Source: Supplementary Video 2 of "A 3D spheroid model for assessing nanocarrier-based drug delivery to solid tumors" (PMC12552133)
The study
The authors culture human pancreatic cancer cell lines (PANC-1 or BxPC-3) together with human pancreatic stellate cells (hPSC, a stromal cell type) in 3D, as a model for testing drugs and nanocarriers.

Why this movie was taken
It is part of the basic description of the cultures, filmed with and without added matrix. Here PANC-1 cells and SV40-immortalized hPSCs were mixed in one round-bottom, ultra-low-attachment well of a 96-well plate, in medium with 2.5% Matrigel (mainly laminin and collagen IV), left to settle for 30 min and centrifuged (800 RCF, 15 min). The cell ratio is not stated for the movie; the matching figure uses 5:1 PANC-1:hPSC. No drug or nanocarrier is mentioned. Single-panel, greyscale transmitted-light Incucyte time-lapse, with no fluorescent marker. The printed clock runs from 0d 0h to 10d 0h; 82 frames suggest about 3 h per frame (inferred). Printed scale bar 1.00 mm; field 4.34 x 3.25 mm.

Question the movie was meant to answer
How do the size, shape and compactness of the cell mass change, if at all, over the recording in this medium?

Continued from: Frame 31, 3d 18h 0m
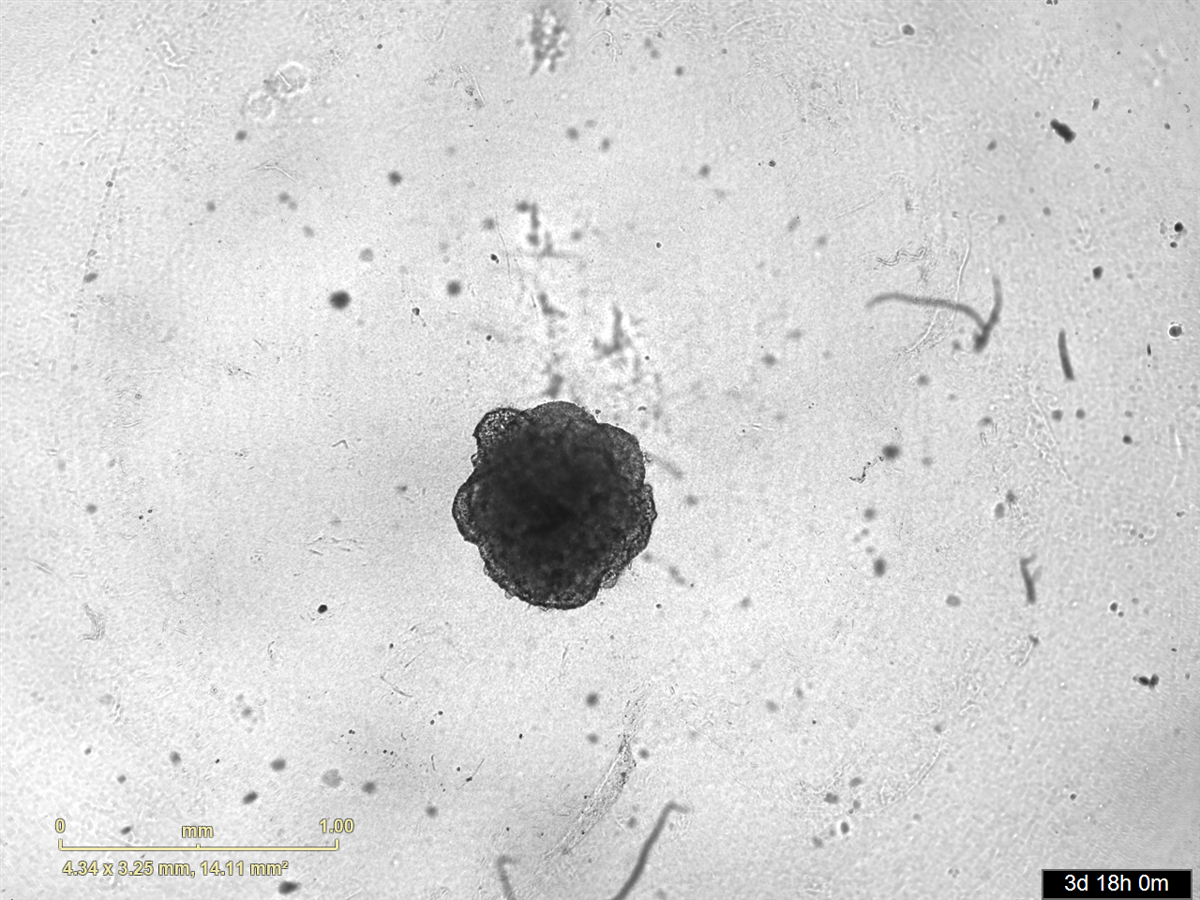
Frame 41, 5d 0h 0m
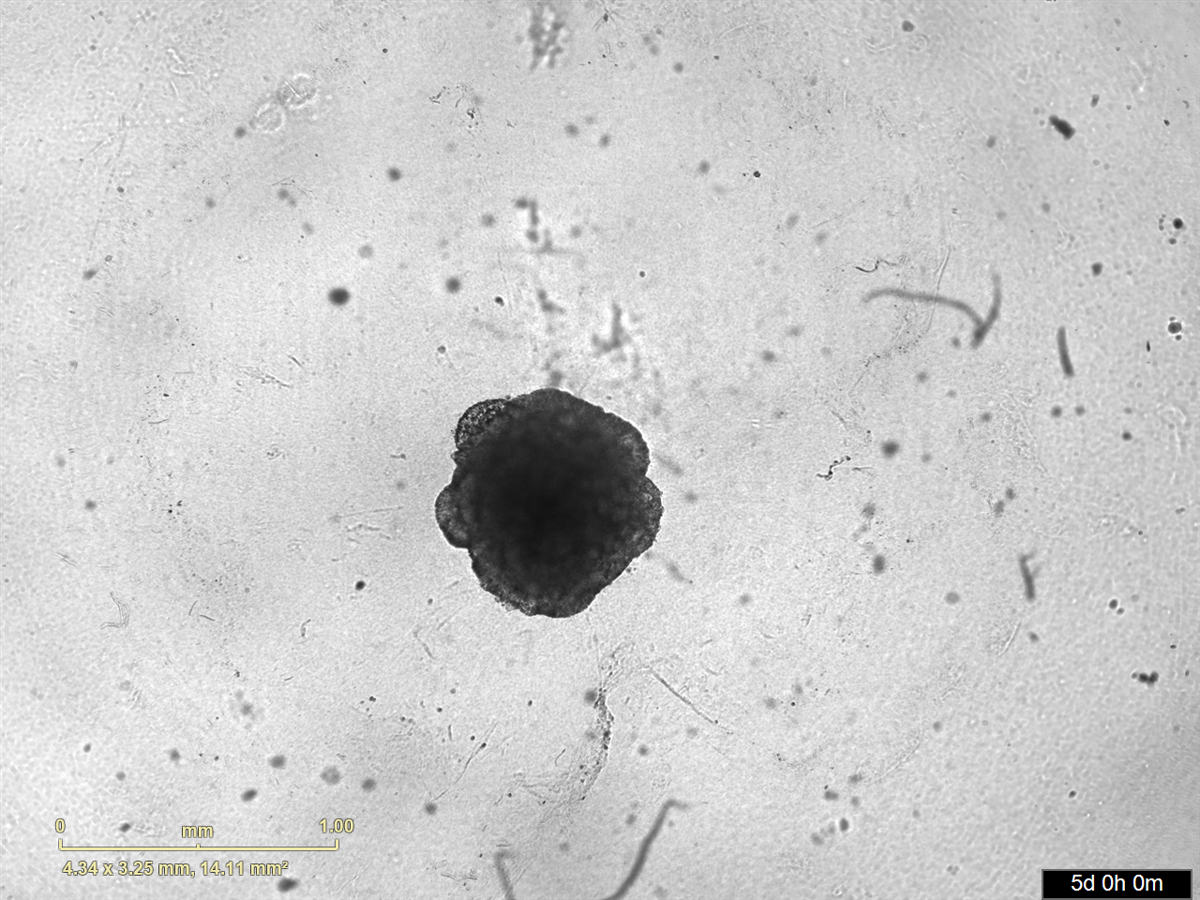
The cells keep the spheroid growing as one cohesive tissue, from about 0.74 by 0.75 mm to 0.82 by 0.83 mm. Projected area rises by about a fifth, but over 30 h instead of 21 h. If thickness scales with width, volume now doubles in about three days, so relative growth is probably slowing. In other spheroids, limited oxygen and nutrient supply restricts division to the outer layers. The darkening interior fits a thicker mass but cannot show hypoxia or death.

The surrounding layer still converges from all sides, now at about 3 to 5 µm per hour. The strand below the spheroid moves some 0.13 mm toward it. A steady, slightly quickening pull fits cell traction on a connected matrix, though sagging of that matrix is not excluded.

The surface develops unevenly. Two paler lobes on neighbouring parts of the rim stay distinct behind clefts. The strongly granular one is the original bud, while several other clefts become shallower and their domes join a broader outline. Lobes with weaker cohesion or a different cell mix may resist merging, whereas adhesion and cortical tension could be smoothing the others. This tempers my earlier picture of lobes simply becoming sharper.

The spheroid barely travels and no cells stream outward, so expansion remains collective.

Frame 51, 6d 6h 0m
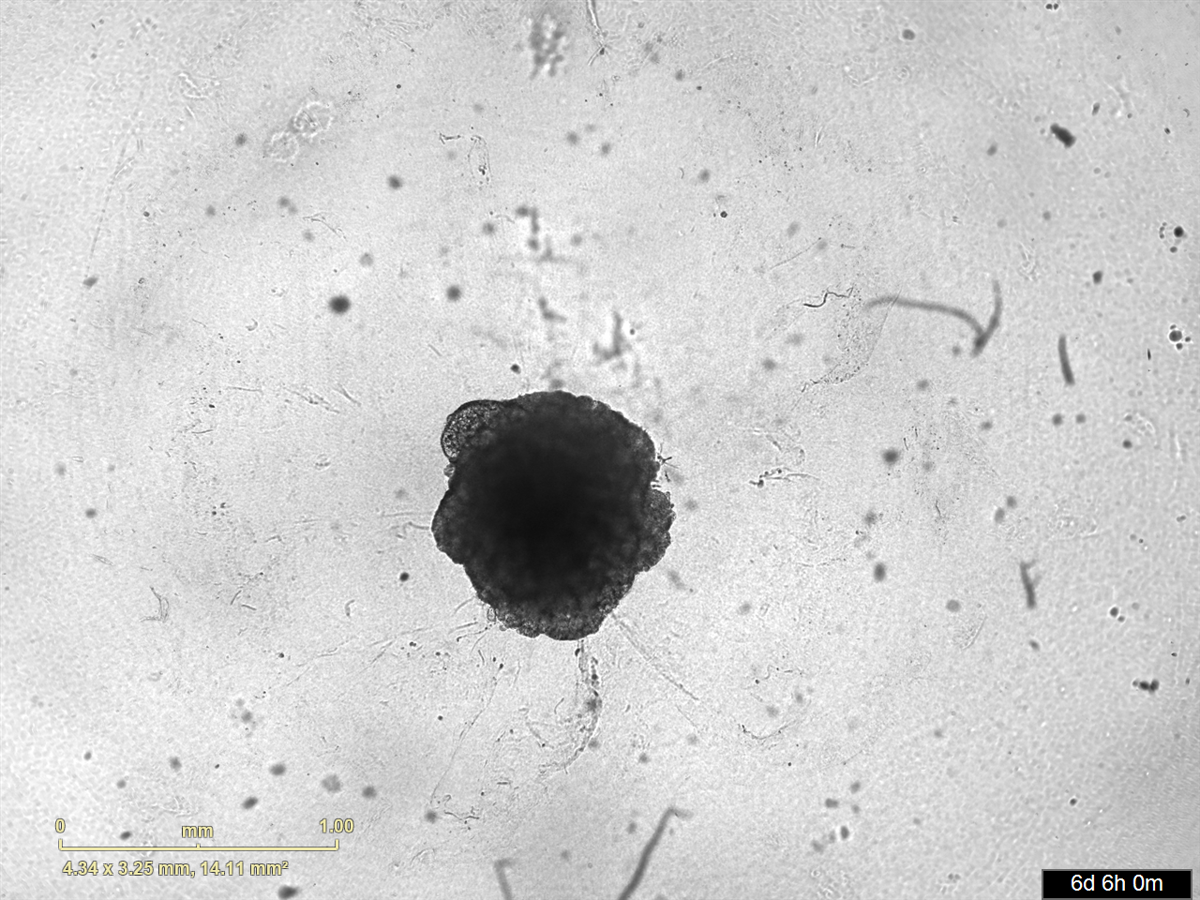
The spheroid continues to draw in its surroundings as it grows, and the motion quickens. Fine fibres and particles on all sides move inward at about 5 to 9 µm per hour, against 3 to 5 before, some by 0.15 to 0.25 mm in this interval. Material near the margin and more than a millimetre away moves at similar speed, so it probably belongs to one connected matrix layer, drawn in by integrin-based actomyosin traction, with stellate cells likely contributors. Because it converges from opposite sides, sliding of the spheroid cannot explain it, although matrix sagging down the curved well could contribute. Strands radiating from the margin away from the debris could be matrix aligned by tension or thin cell protrusions.

Growth nearly holds its pace: width rises from about 0.82 by 0.83 mm to 0.87 by 0.90 mm, a little under a fifth more area in 30 h.

The granular lobe swells and stays paler and distinct, so it is probably thinner or looser, while its paler neighbour blends into the rim. Small bodies and spiky fragments gather at the opposite cleft, either shed cells or captured material.

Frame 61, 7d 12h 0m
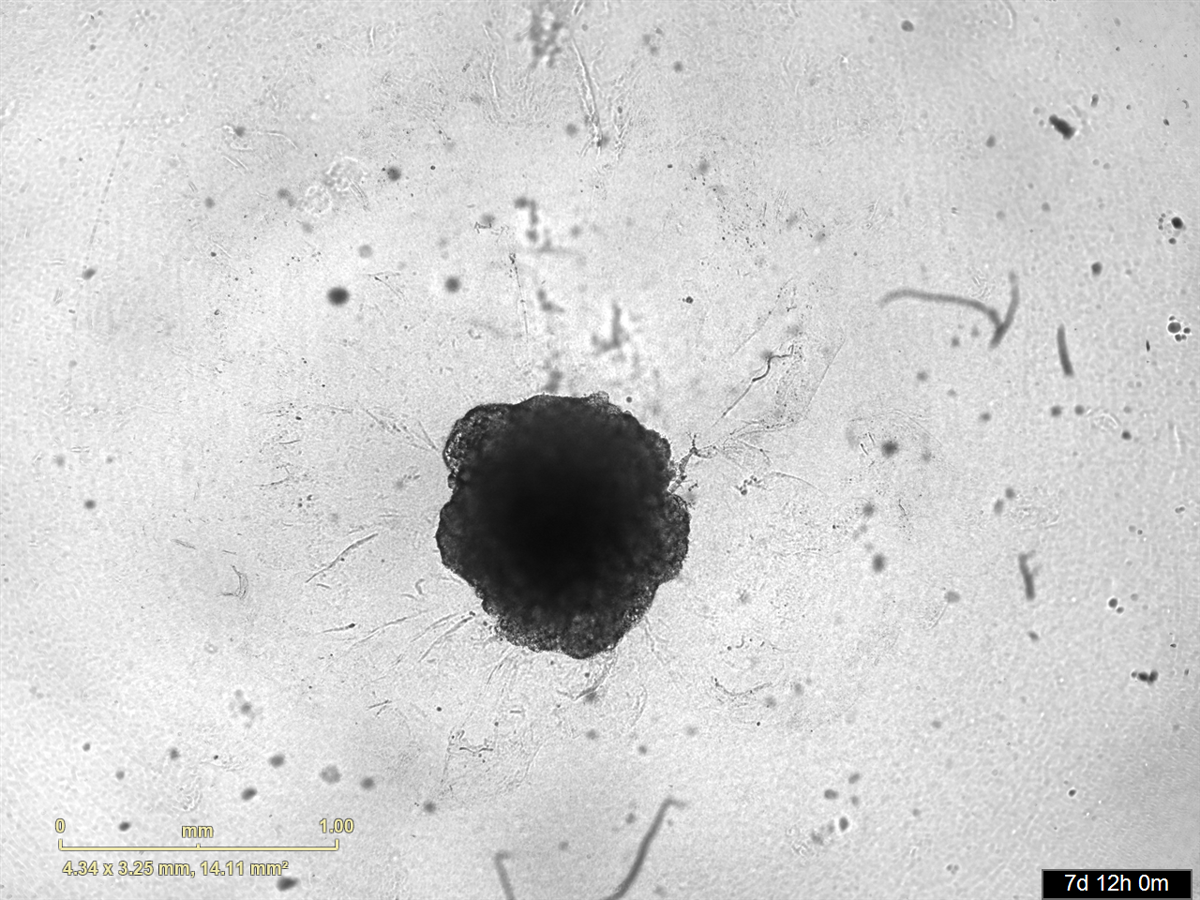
The spheroid gathers in its connected matrix fastest so far, which strengthens the case for traction. A wavy fibre beyond the debris-facing cleft moves about 0.3 mm inward at a fairly steady pace, and the layer converges from all sides at roughly 7 to 10 µm per hour, from more than a millimetre away. By 7d 3h strands link that fibre's layer to branched fragments in the cleft, as expected if integrin-bound cells were tensioning matrix, perhaps with stellate help. Inward motion from opposite sides argues against general drift or sliding of the spheroid. Below the spheroid, a long strand shortens toward the margin. Fine radiating strands could still include cell protrusions.

The spheroid itself widens from about 0.87 by 0.90 mm to 0.92 by 0.95 mm, roughly 13% more area in 30 h, against nearly 20% before. Relative growth therefore slows in this interval, consistent with supply-limited division or greater cell loss. The granular lobe stays paler than the rest of the rim, so its looser or thinner state persists, although its boundary fades at times.

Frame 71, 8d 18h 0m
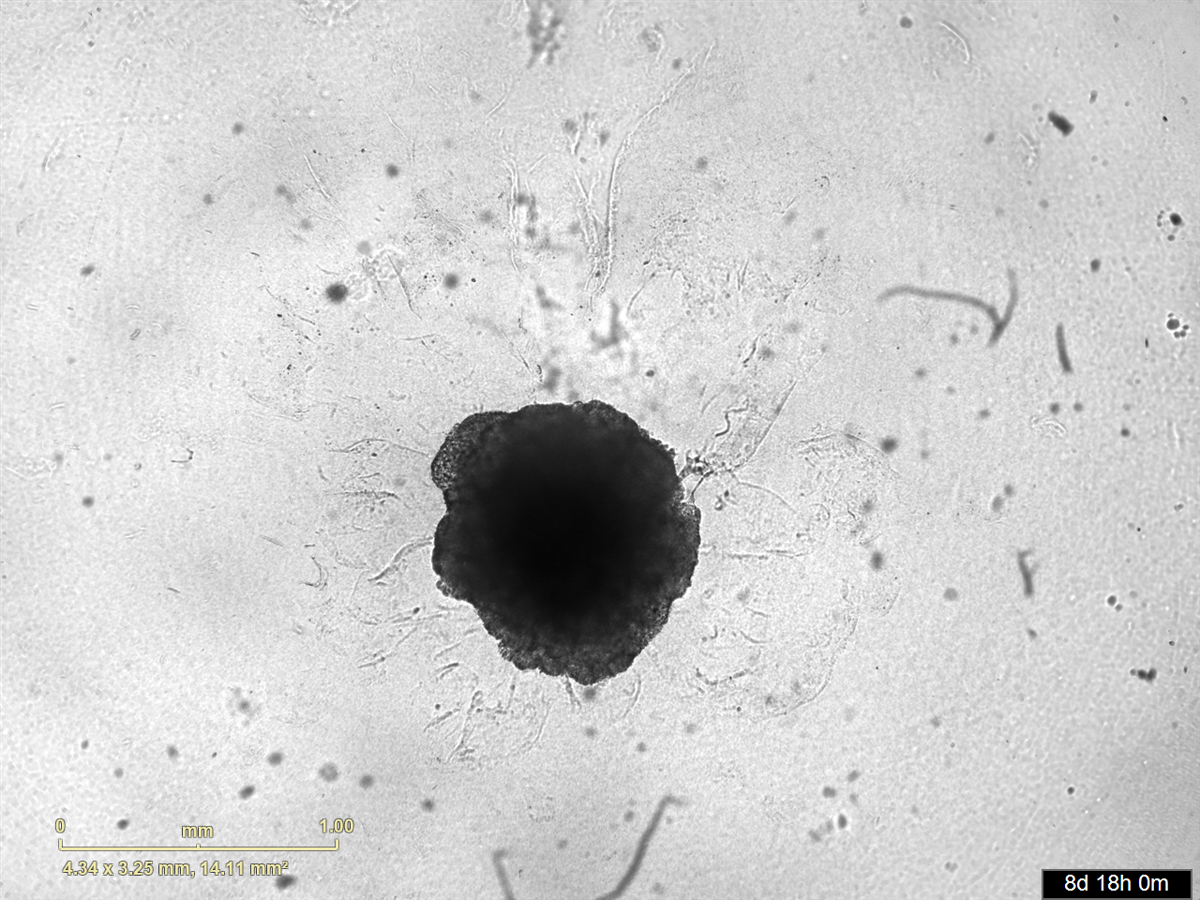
The spheroid keeps hauling in its surroundings, which now look more like a continuous matrix film being wrinkled than separate fibres. The long strands on the debris-facing side extend about 0.5 mm closer, a thick fibre beside the rim next to the granular lobe is drawn in by about 0.2 mm until it nearly meets the margin, and folds and a curved edge stand out opposite. The film still moves at about 5 to 9 µm per hour. Because several strands approach intact from outside, those at least are pulled material rather than cell protrusions. Integrin-linked actomyosin traction remains the likeliest cause. The film is probably largely Matrigel, because the authors' matching well without it never shows converging strands over ten days, though stellate cells may add newly secreted matrix; some folds may simply have come into focus.

The spheroid widens from about 0.92 by 0.96 mm to 0.97 by 1.03 mm, again roughly 13% more area in 30 h, so cell production probably still exceeds loss. The granular lobe stays paler behind its notch. Small round bodies accumulate in the opposite cleft, perhaps shed cells or material delivered by the film.

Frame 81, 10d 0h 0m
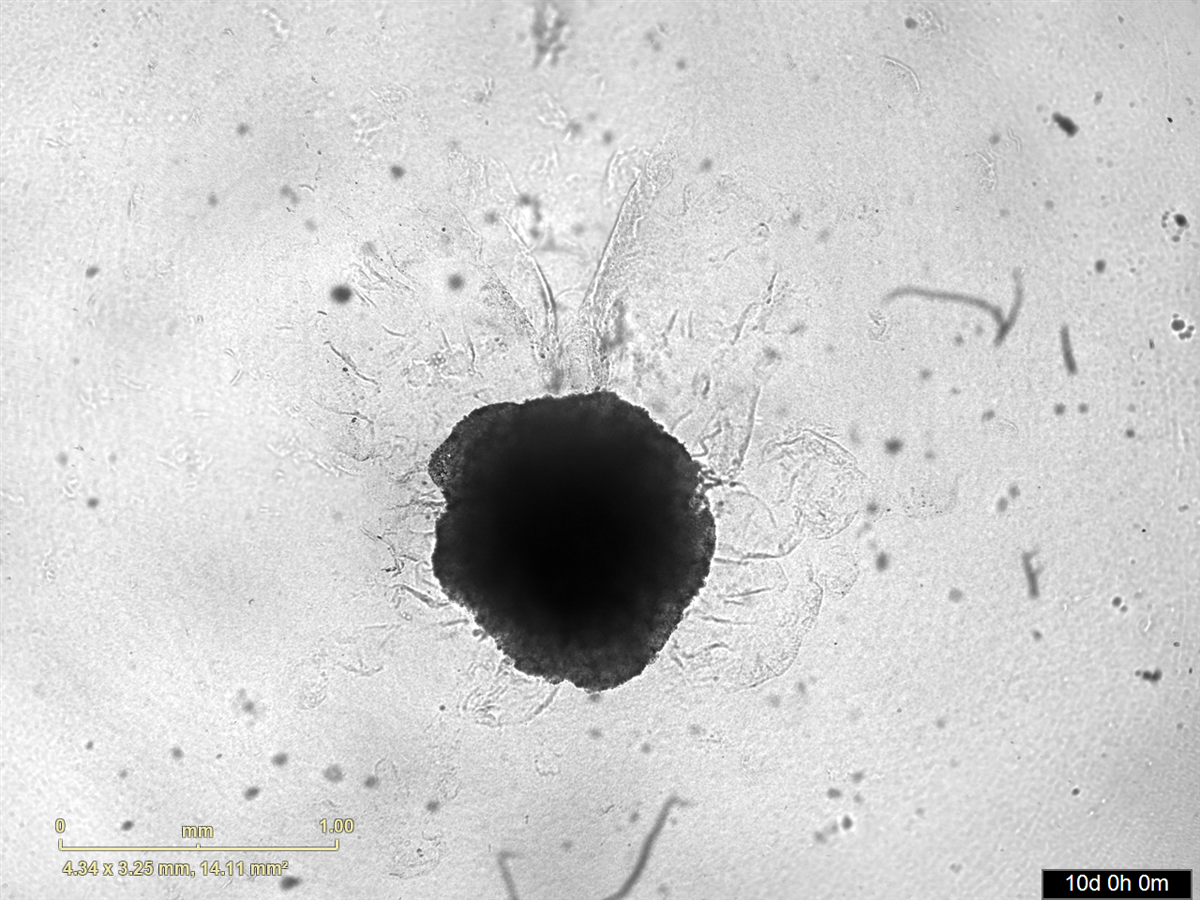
The spheroid is still growing and reeling in its matrix film. The long debris-facing strand moves about 0.35 mm inward until its near end meets the margin, a second strand converges beside it, and folds on both flanks also draw closer. Inward movement from opposite sides favours integrin-based traction over sliding of the spheroid, probably with stellate help, though the cells responsible remain unidentified and sagging of the film down the well is not excluded.

Width rises from about 0.96 by 1.02 mm to 1.03 by 1.08 mm, again a little over 10% more area in 30 h. The opposite cleft largely fills, with its small bodies now pressed against the rim, and the outline rounds, probably as growth and surface tension blend the lobes. The granular lobe shrinks but stays paler.

Overall, the mixture compacted within a day, then expanded nearly fourfold in area over nine days without visible outgrowth. Proliferation is the likeliest cause. In the authors' matching well without Matrigel, the mass took about five days to draw together, reached a minimum area four times larger and then barely enlarged. With one well of each this points to Matrigel as a driver of fast compaction, while composition and core viability remain untested here.

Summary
The cells first act as a contractile tissue, then as a growing one. At 0 h they form a thin, centrifuged sheet of about 1.0 by 1.2 mm, with round, separately outlined cells. Within 3 h they pull into a mass about 0.75 mm across, and by 12 to 21 h into a spheroid of about 0.53 mm, probably through integrin and cell-cell adhesions carrying actomyosin tension. Fine strands pointing at the mass from 3 h suggest that it already tensions the Matrigel. By 2d 3h expansion exceeds compaction. Width reaches about 0.68 mm at 2d 21h, 0.82 mm at 5d and 1.03 by 1.08 mm at 10d, most likely through proliferation, although no divisions are resolved. Relative growth declines from about 3d and again after 6d, as expected if oxygen and nutrients limit division. The rim breaks into lobes from 2d 21h, and several later blend into a rounder outline. From 2d 21h to the end, a surrounding film converges on the spheroid, speeding up from about 2 to 4 to as much as 10 µm per hour, probably matrix under integrin-based traction. Stellate cells may supply much of the force, but nothing here identifies them.

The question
The movie answers size and shape clearly and compactness only partly. Projected area falls to roughly a quarter of its starting value by 21 h, with most of the loss in the first 9 h, then rises nearly fourfold by 10d. Shape goes from an angular sheet (0 h) to a near-round spheroid (12 to 21 h), a lobed one (2d 21h to 6d 6h) and a partly rounded one (10d). Early compaction is evident from closing holes, lost cell outlines and the smoother margin. Later compactness is uncertain, because darkening also follows from thickness, and height and cell density are unmeasured. In the authors' matching well without Matrigel, a sheet about 1.75 mm wide opens gaps, takes about five days to draw in to 0.87 mm², against 0.22 mm² by 21 h here, and then barely enlarges. This supports Matrigel as a driver of fast compaction, but it is one well of each, the starting sheets differ, and BxPC-3 with stellate cells compacts within hours even without Matrigel. Without single-cell-type cultures, the stromal share cannot be assigned.

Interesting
First, the surrounding film moves inward from all sides from 2d 21h, at similar speed near the margin and over a millimetre away. The matching no-Matrigel well shows no such movement, while BxPC-3 with stellate cells in Matrigel pulls thick, taut strands by 3 h. This suggests that the spheroid tensions and gathers Matrigel, which could alter nanocarrier entry. I am moderately confident of traction; film sagging down the round bottom needs a cell-free Matrigel well to exclude. Staining for laminin, collagen I and fibronectin, tracking beads, and blocking integrin β1 or myosin would test it.

Second, one granular lobe, the bud that appears at about 1d 9h to 12h, stays paler and distinct to the end, while neighbours merge. It may be looser or thinner, or differ in cell mix. Its persistence is clear; the cause is a guess. Labelled PANC-1 and stellate cells, with N- and E-cadherin staining of cleared spheroids, would help; E-cadherin is nearly absent from matrix-free spheroids of this pair (PMC7251727).

Third, diameter rises by about 0.07 mm per day at 2 to 4d and nearly steadily by 0.05 mm after 5d. This fits growth in a supply-limited outer shell, with low to moderate confidence because height is unknown. EdU, hypoxia and cleaved-caspase staining of sections could test it.

